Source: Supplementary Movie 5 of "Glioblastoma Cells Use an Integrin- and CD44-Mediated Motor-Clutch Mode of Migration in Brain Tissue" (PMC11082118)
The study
The authors place human glioblastoma cells (the U251 line and low-passage patient-derived lines) on 300 µm slices of normal adult mouse brain, let them enter the tissue overnight, and film them by confocal microscopy to test which mode of migration they use.

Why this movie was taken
It is an example of U251 cells in brain tissue, the kind of recording used to track single cells. Green: U251 cells (the stably transfected line expresses GFP-actin). Magenta: fluorescent isolectin IB4, added to stain vasculature; the legend says magenta shows vasculature and microglia. No drug treatment is mentioned. Frames in these experiments are maximum projections of z-stacks (typically 8-9 planes, 10 µm apart), taken as 3 × 3 tile scans with a 20× lens every 10 min at 37 °C. The printed clock runs from 0 to 520 min. Scale bar 100 µm. The file is matched to the legend by file number; no label in the frames names the cell line.

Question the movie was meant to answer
Do U251 cells move within brain tissue, and if so, how and where relative to the magenta-labelled structures?

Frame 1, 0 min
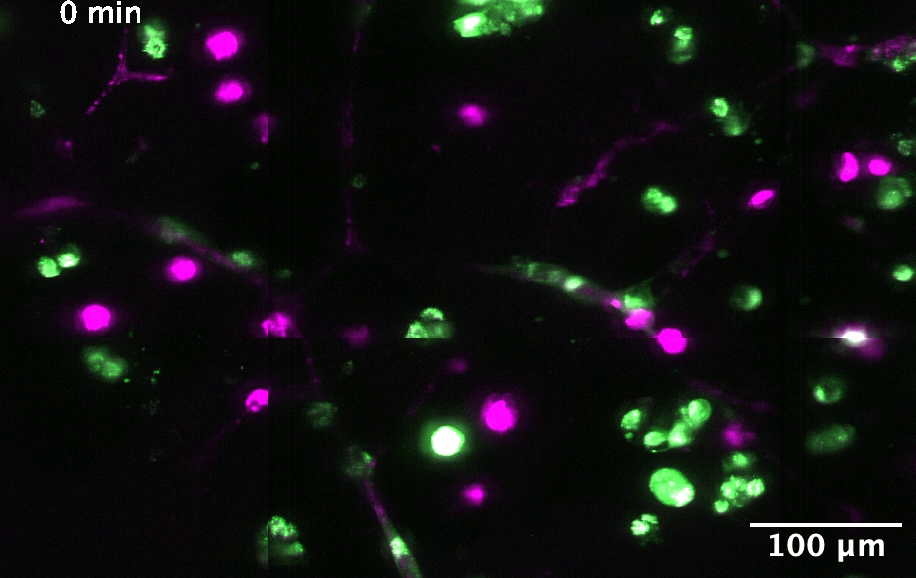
Human glioblastoma cells have been given a night to enter living mouse brain tissue, where they must find room to move among tightly packed neuronal and glial processes. Vessels offer an alternative track: in other work, glioma cells often follow the basement membrane and loose perivascular space. Isolectin IB4 binds galactose-bearing sugars on mouse endothelium and microglia, so it marks both this track and the resident immune cells. GFP-actin reports the tumour cells' actin, the machinery for either leading-edge protrusion and adhesion or pressure-driven blebbing; the time-lapse asks which cells move, and how.

At the start the U251 cells are in two states. Some are stretched along lectin-positive strands, probably capillaries: one slender cell, or a short file of cells, extends about 100 µm to a vessel branch point, and another lies along a strand at the lower edge. Many others, away from visible vessels, are rounded, lobed or split into bright globules; these may be blebbing, poorly attached or dying. The compact, round lectin-positive bodies are probably microglia or macrophages, in an activated, amoeboid form expected in cut tissue. Alignment suggests vessel guidance, but one frame shows no movement, and projection through depth can make separate cells and vessels appear to touch.

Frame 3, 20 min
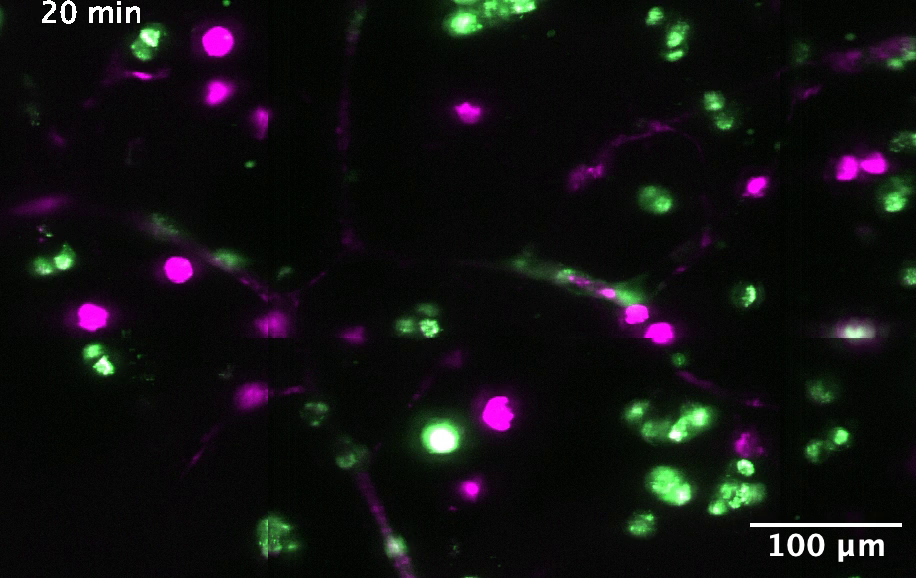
Over these 20 minutes the U251 cells reshape far more than they travel. The rounded cells away from visible vessels redistribute actin and change their lobes without leaving their places; by 10 min an oval cell at the right edge has become two bright lobes. Changes this fast suggest actomyosin contraction with membrane blebbing, so many are probably not inert remains, although apoptotic cells bleb too and division cannot be excluded for the two-lobed cell.

The vessel-associated cells keep their stretched form. The one at the branch point loses some bright actin patches, and lectin-positive material now shows along its length, but it makes no clear advance beyond a small shift shared by the whole tissue. Alignment with vessels persists; migration along them is not yet shown.

The lectin-positive immune cells also change outline, and one shortens and shifts several micrometres, consistent with living microglia surveying injured tissue.

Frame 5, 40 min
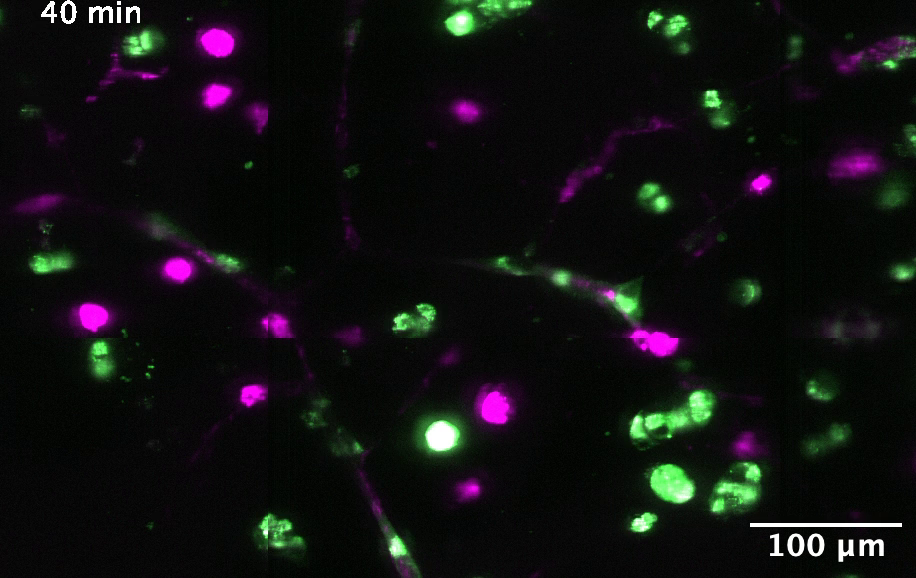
U251 cells begin to travel along vessels elsewhere in the field, while the stretched cell at the branch point reorganises its front rather than moving its body. On a fine vertical strand that ends at a small vessel node, a faint actin-rich body slides about 10 µm toward the node. On the lower vessel, the hindmost of two rounded cells moves about 10 µm along the strand toward its neighbour. Both keep to the strand's axis, as guided migration would, but 20 minutes is short.

The branch-point cell's actin, spread along the shaft at 20 min, gathers in a few patches, the brightest in a triangular end with corners pointing along different branches. A thin process from this end reaches toward two round lectin-positive cells, into space the nearer one left as it moved roughly 15 µm against its neighbour. This looks more like actin-driven protrusion testing routes at a junction than blebbing, though whether the immune cell made room is a guess. The cell at the lower edge makes no clear advance.

Away from visible vessels, U251 cells keep remodelling in place; one lobed cluster now looks continuous around a dark, round void, possibly a vacuole.

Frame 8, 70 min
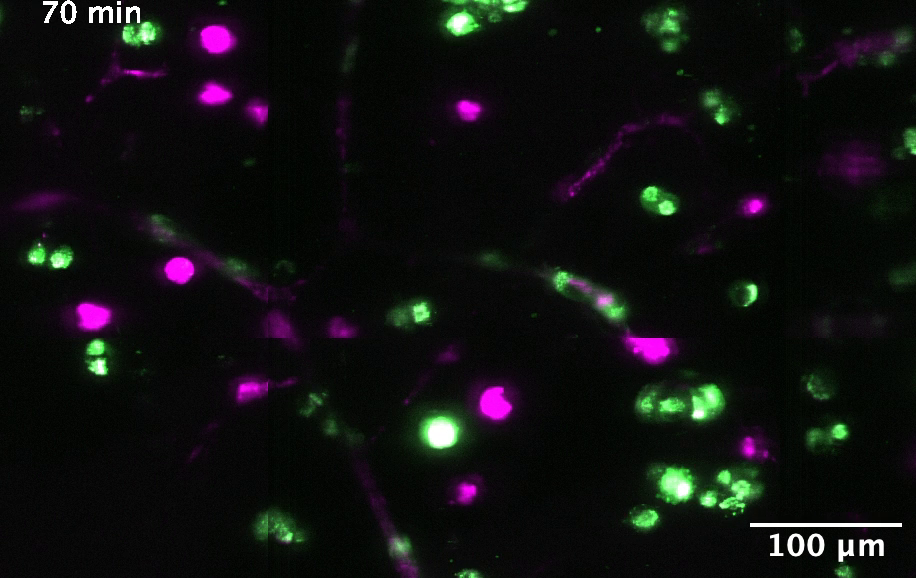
Vessel-associated U251 cells now travel while the stretched cell at the branch point withdraws its exploratory front. The faint cell on the vertical strand advances about 15 µm toward the node, and the two rounded cells on the lower vessel move up it together by about 8 µm each, changing lobes as they go. Movement along the strands by cells in several places favours vessel guidance over chance alignment.

At the branch point the triangular end loses its side corners by 50 min and becomes blunt, leaving one thin extension in line with the vessel. Actin now outlines a body hugging lectin-positive material, probably the vessel wall. This fits protrusions that probe several branches and retract where they fail to anchor. My earlier idea that an immune cell made room is weaker, because a tile seam cuts through that pair.

Away from visible vessels, one round cell gathers actin into a crescent by 50 min and keeps it on the same side: stable polarity, or cortex pushed aside by a vacuole or nucleus, without displacement. A large lobed neighbour turns and compacts into a smooth, partitioned capsule, while nearby cells become granular or split into globules, so some may be dying.

A lectin-positive cell, probably a microglia, also moves about 15 µm, mostly after 60 min.

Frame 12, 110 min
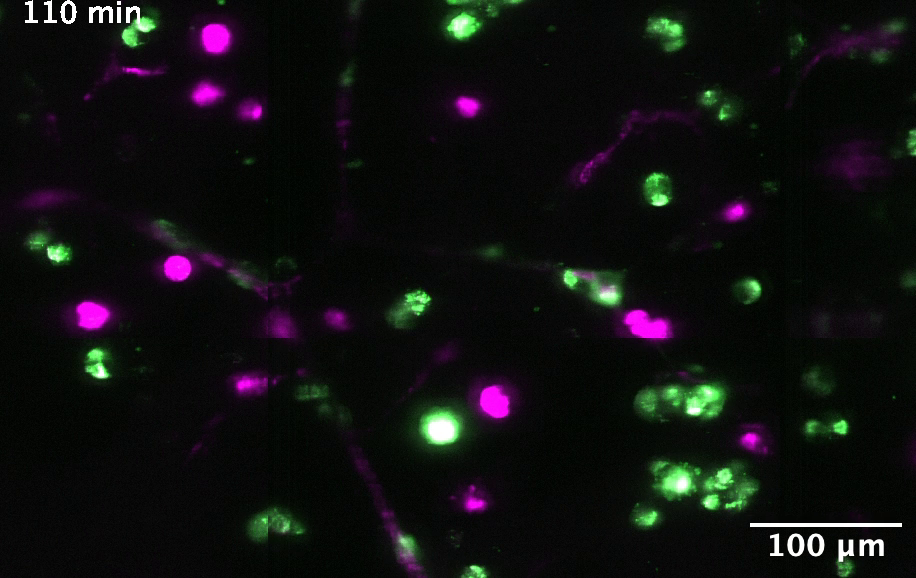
The vertical strand carries a migrating U251 cell and appears to be pulled by it. The cell advances about 14 µm, and since 20 min the node ahead of it has come about 14 µm toward the cell, while nearby lectin-positive cells share only about 5 µm of that shift. In other work, U251 cells in mouse brain slices pull vessel in toward their leading edge (PMC6818150). Traction would explain this, though local tissue relaxation could too. On the lower vessel the two cells move on by about 15 and 7 µm and close up, and a cell on the oblique vessel slides about 10 µm toward its branch.

The stretched cell at the branch point shortens and rebuilds its front without net travel. Its front is blunt by 80 min, a new corner grows to one side from 90 min, and by 110 min it is a broad triangle. The rear actin patch comes forward about 5 µm while the leading end gains no ground, so contraction against a held front is likely.

Away from visible vessels, a two-lobed cell becomes a single round body, favouring reversible shape change over division, and the actin crescent in another softens. One probable microglia moves about 13 µm, similar to the travelling tumour cells.

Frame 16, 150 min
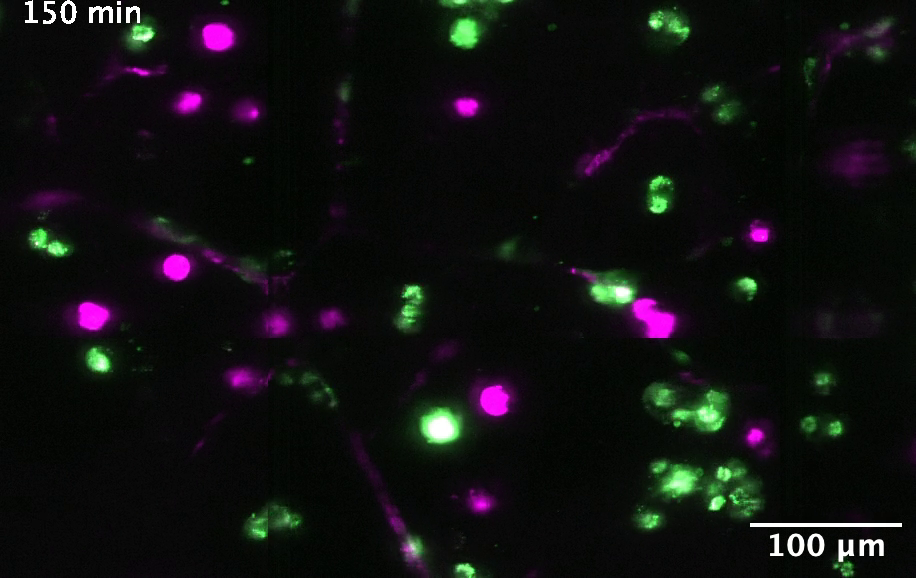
The stretched U251 cell at the branch point joins the travellers: it hauls its rear forward and its whole body follows. Its rear actin patch advances about 20 µm, fastest after 140 min, and meets the front patch, which moves about 10 µm. The side corner extends until 130–140 min, then folds in, leaving a compact cell against the lectin-positive pair. A thin lectin-positive thread stays in place and is uncovered behind it, so this is not tissue drift. Protrusion, then rear retraction, fits actomyosin-driven movement along a track, with no blebs needed. A lectin-positive spot inside the body moves with it, so it is probably taken-up or bound lectin, not vessel wall as I suggested.

Other U251 cells advance on their own vessels. The two on the lower vessel move about 20 µm and overlap where a side branch leaves, one lengthening along the strand. The cell on the vertical strand slows, covering about 10 µm, with the node still held toward it. A slender cell at the end of the thick vessel sets off about 18 µm down a thin strand.

Off the vessels, U251 cells keep reshaping in place: the partitioned capsule widens and its actin moves to one end. One probable microglia covers about 20 µm.

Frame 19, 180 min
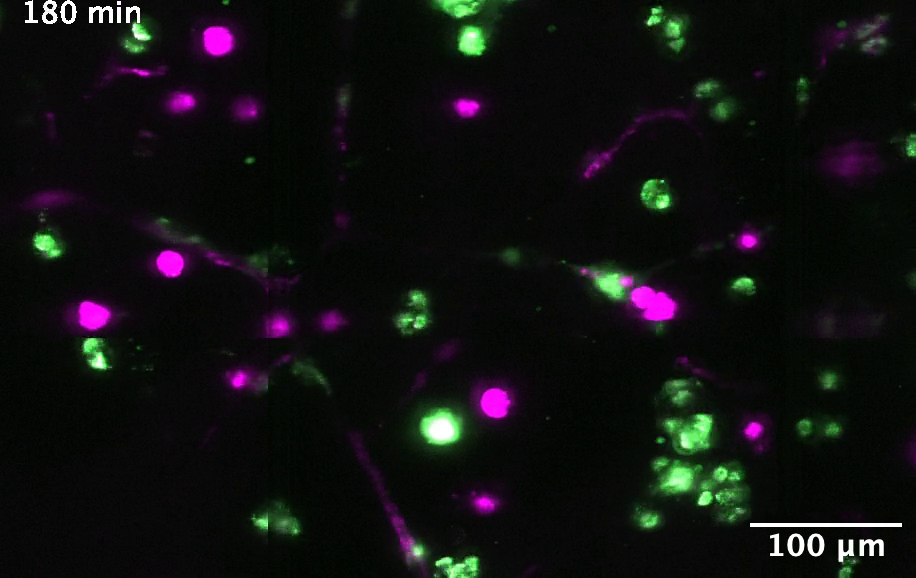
The U251 cell at the branch point stops travelling and spreads again: its body makes no net advance from 150 to 180 min, while its compact shape becomes triangular and a thin actin-containing tail reappears along the uncovered thread. Travel followed by re-anchoring suggests stepwise, adhesive migration. The lectin spot slides about 8 µm to the cell's edge, so my uptake explanation is weaker; it may be on or beside the cell.

Around this cell, structures converge. A small actin-rich cell or process moves about 25 µm toward the lectin-positive pair, mostly after 160 min, and the end of a vessel strand beyond it comes about 9 µm the same way, keeping its shape. Pulling on the vessel would do this, but immune motility or local drift could contribute.

On the lower vessel, the two travellers separate at the side branch: one stretches along the main strand with a thin trailing tail, the other moves up against a lectin-positive cell on the branch. The slender cell from the thick vessel goes on about 16 µm down its strand, while the cell on the vertical strand nearly pauses.

Off the vessels, the partitioned capsule turns from lying across to upright, fastest at 160–170 min.

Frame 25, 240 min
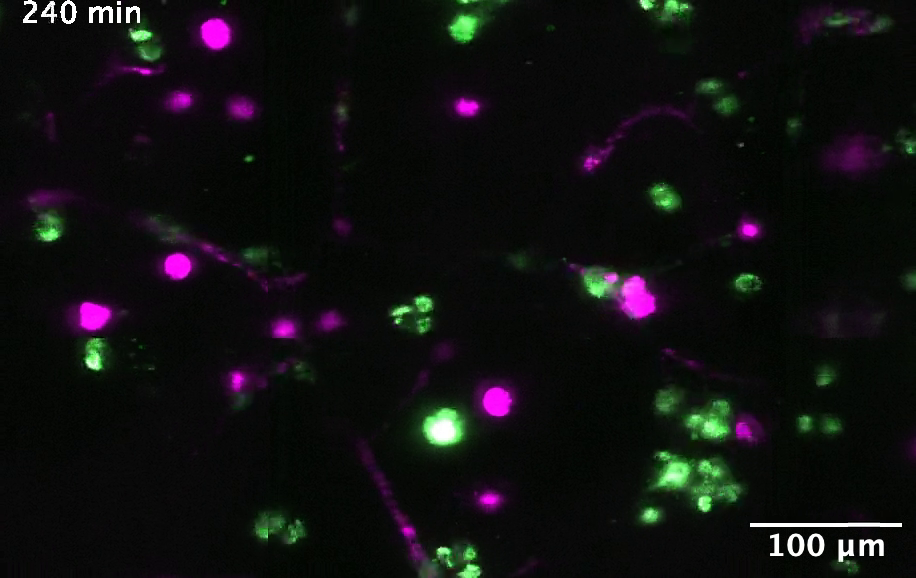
The U251 cell at the branch point gives back some of the ground it gained. Its body slides about 10 µm back toward its tail by 200 min, then mostly holds, ending compact against the shortened thread. The lectin-positive pair backs up about as far, mostly in the first 10 min, then rotates. A front losing its anchorage while the tail still holds would explain this recoil, but the pair may instead push or be pulled along. The vessel strand ahead still comes nearly 15 µm closer, so some pull on it probably persists.

Elsewhere U251 cells keep moving along strands. The slender cell that left the thick vessel covers about 22 µm more, shortening as it goes. One of the former lower-vessel pair passes the lectin-positive cell and travels about 17 µm down the side branch, and the cell at the lower edge slides about 14 µm outward along its vessel. The cell on the vertical strand stays parked until about 230 min, then starts again.

Off the vessels, the partitioned capsule comes apart after 210 min into a small round body and a granular cluster. A lectin-positive cell touching the cluster appears larger and dimmer by 240 min. Fragmentation with microglial engagement is plausible, but separation of two attached cells also fits.

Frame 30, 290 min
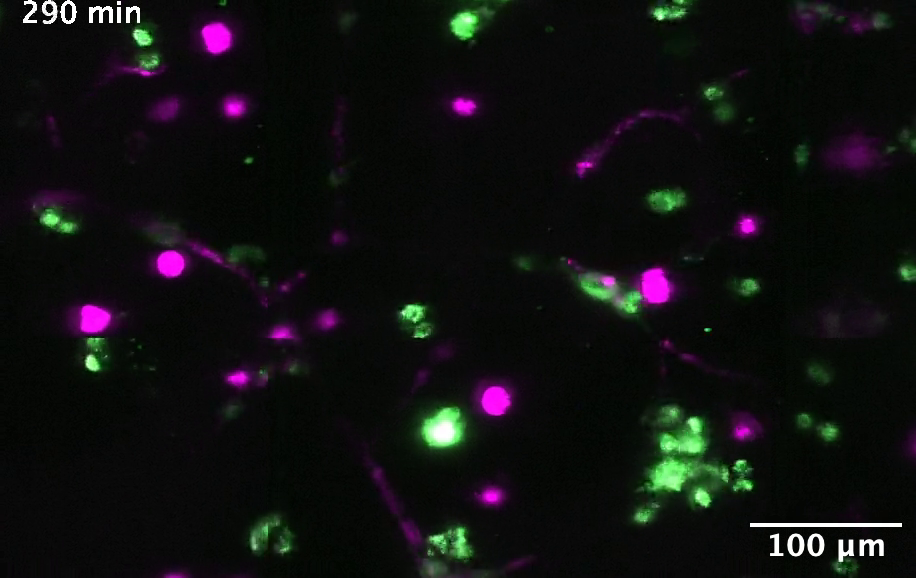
The U251 cell on the vertical strand resumes its journey and moves faster than before, about 45 µm toward the node by 290 min, fastest at 240–250 min. As it goes, the node slips about 8 µm back toward its original place, as if a pull on the vessel were being released. In other work with U251 cells, vessel relaxes behind a cell's trailing edge (PMC6818150); here the cell has not yet passed the node, so a change of grip ahead of it is only a guess. The compact body moves as a whole, which favours a migrating cell over actin sliding inside a longer one. The slender cell from the thick vessel also covers about 27 µm.

The branch-point cell ends its recoil and elongates with its tail held. From 260–270 min an actin-rich front emerges beneath the lectin-positive pair, about 20 µm ahead of the old front, with a thin process reaching the next strand. The pair appears as one round body and moves off about 14 µm. The front is probably protruding past it, but the lobe could be a second tumour cell being uncovered.

Off the vessels, the capsule's two pieces come together again and merge in outline with the cluster below, leaving the lectin-positive cell. Microglial engagement now looks less likely than reversible association.

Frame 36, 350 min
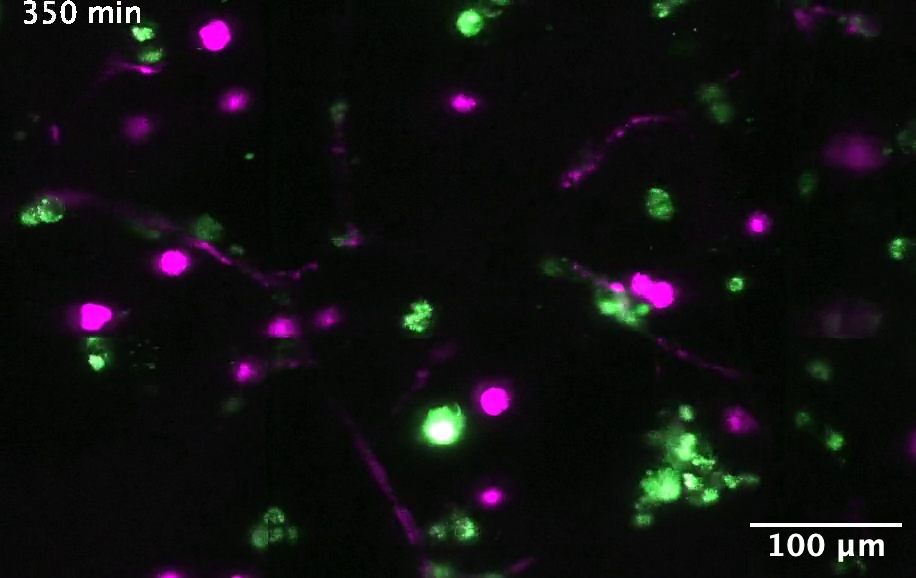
U251 cells keep travelling along several vessels. On the vertical strand, the leading cell advances about 40 µm more and reaches the lectin-positive node. A second faint actin-rich body follows from the strand's upper end, covering nearly 60 µm, faster after 320 min. The two start and stop independently, so they are probably separate cells using one track. The slender cell that left the thick vessel moves on about 20 µm. On the oblique vessel, another cell rounds up and moves about 30 µm away from the branch, so vessels do not impose one direction.

The branch-point cell holds its front while its rear closes in, most abruptly after 340 min, ending compact: a second protrude-then-contract cycle. The faint cell behind follows by about 18 µm. The lectin-positive pair separates, then swings against the tumour cell, so its earlier single round outline was probably overlap in projection.

Off the vessels, the large cluster loosens and rearranges its globules without travelling.

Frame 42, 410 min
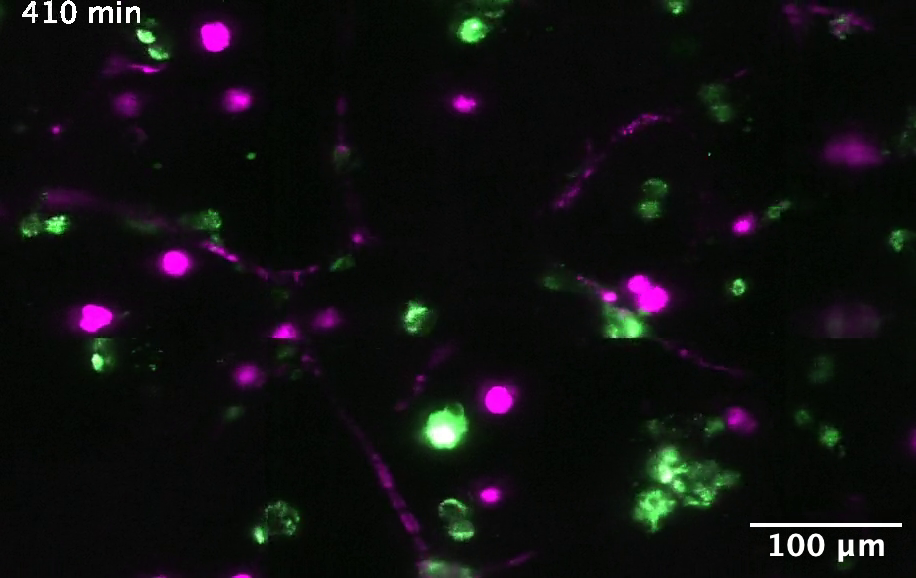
The leading U251 cell on the vertical strand passes the vessel node and turns. It rounds the node by 380–390 min, then by 410 min is elongated toward the tip of the oblique vessel's arm, about 15–20 µm in all. A faint lectin-positive link joined these two vessels early in the recording, so the cell is probably following one bending track rather than crossing open tissue. The follower advances about 30 µm, mostly before 390 min, then slows.

The slender cell that left the thick vessel also changes course. It rounds up by 370 min, then elongates sideways and moves toward a probable microglia on the branch leading to the branch point, roughly 35 µm along its path. Two cells re-elongating as they turn fits adhesive, stepwise steering, although no strand is visible under the second turn.

The branch-point cell slides about 10 µm forward, mostly by 370–380 min, then appears to stall; the tile seam cuts it there, so its front cannot be judged. The cell that rounded up on the oblique vessel pauses too.

Off the vessels, cells still reshape in place: one oval cell becomes two round lobes (division or reversible lobing), and the large cluster's globules turn granular, perhaps by fragmentation.

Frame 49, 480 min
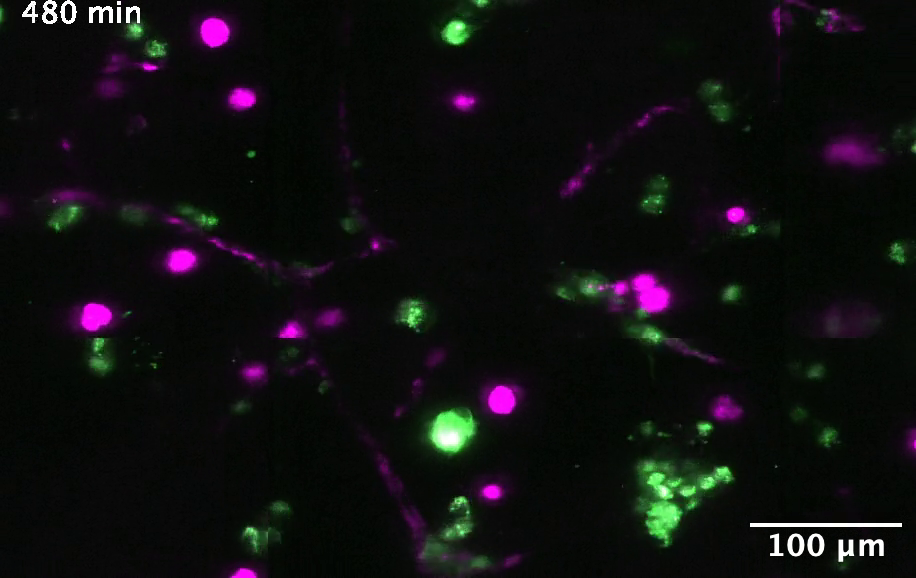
The branch-point U251 cell now resolves into two actin-rich bodies. Until 440 min it is one broad mass; by 460 min one part lies about 20 µm back, behind the lectin-positive pair, while the other moves roughly 15 µm forward onto the next strand and sends out a thin side process. This supports my earlier suspicion of a second tumour cell hidden in projection, though division or extreme stretching remains possible.

On the vertical strand, the follower advances about 45 µm. The leader continues some 25–30 µm along the oblique vessel's arm to its junction, confirming the turn. The slender cell from the thick vessel reaches the probable microglia by 430 min and slides along its side, about 20 µm, before holding there, so contact does not block the tumour cell. On the oblique vessel, the cell that had rounded up flattens against the strand and stretches into two lobes without net travel; a pair farther from the junction shifts about 13 µm toward it.

Off the vessels, the large cluster regains distinct globules without travelling, which weakens my reading of irreversible fragmentation.

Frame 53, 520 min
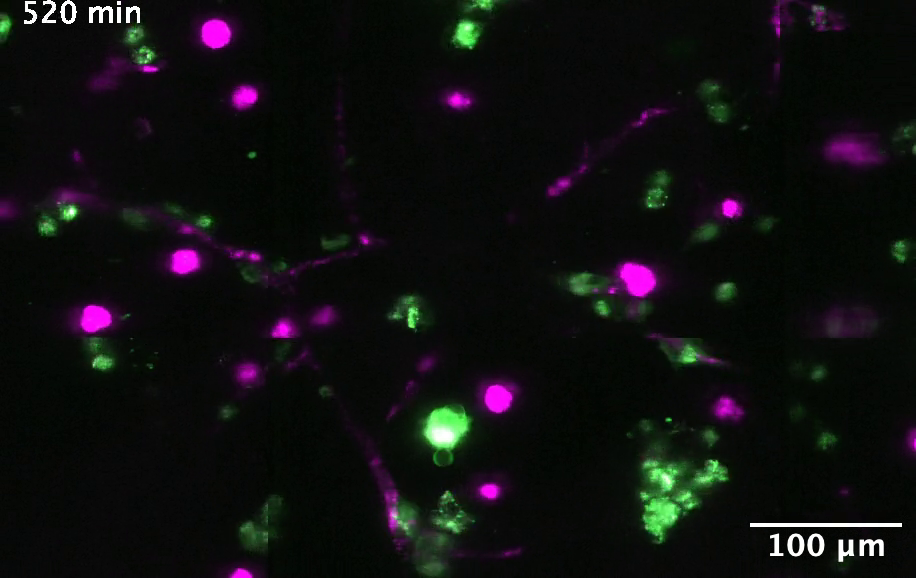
The second U251 cell on the vertical strand begins the leader's turn. By 500 min it elongates at the node, then moves toward the oblique vessel's arm, about 15 µm in all, while the leader creeps only about 12 µm across the junction. A separate actin-rich body appears under the oblique vessel beside it, probably another cell coming up from the junction. Two cells starting the same turn strengthen vessel guidance.

The front branch-point body moves nearly 30 µm along its strand, mostly before 490 min, then holds as a spread triangle. Beside the probable microglia, the slender traveller resumes: its front body moves about 30 µm on toward the branch point, leaving a smaller body behind. At the lower edge, an actin-rich body climbs the vessel by 510 min, and the vessel beside it bows by about 12 µm, as if dragged.

Off the vessels, the brightest round cell grows an actin-rimmed sphere from 490 min, still enlarging to about 13 µm at 520 min. In bleb-driven migration a stabilised bleb can lead the body forward (PMC3989058); here the body stays put, so stress or dying is a likelier cause. Overall, visible travel favours stepwise migration along vessels, while rounded cells mostly reshape in place.

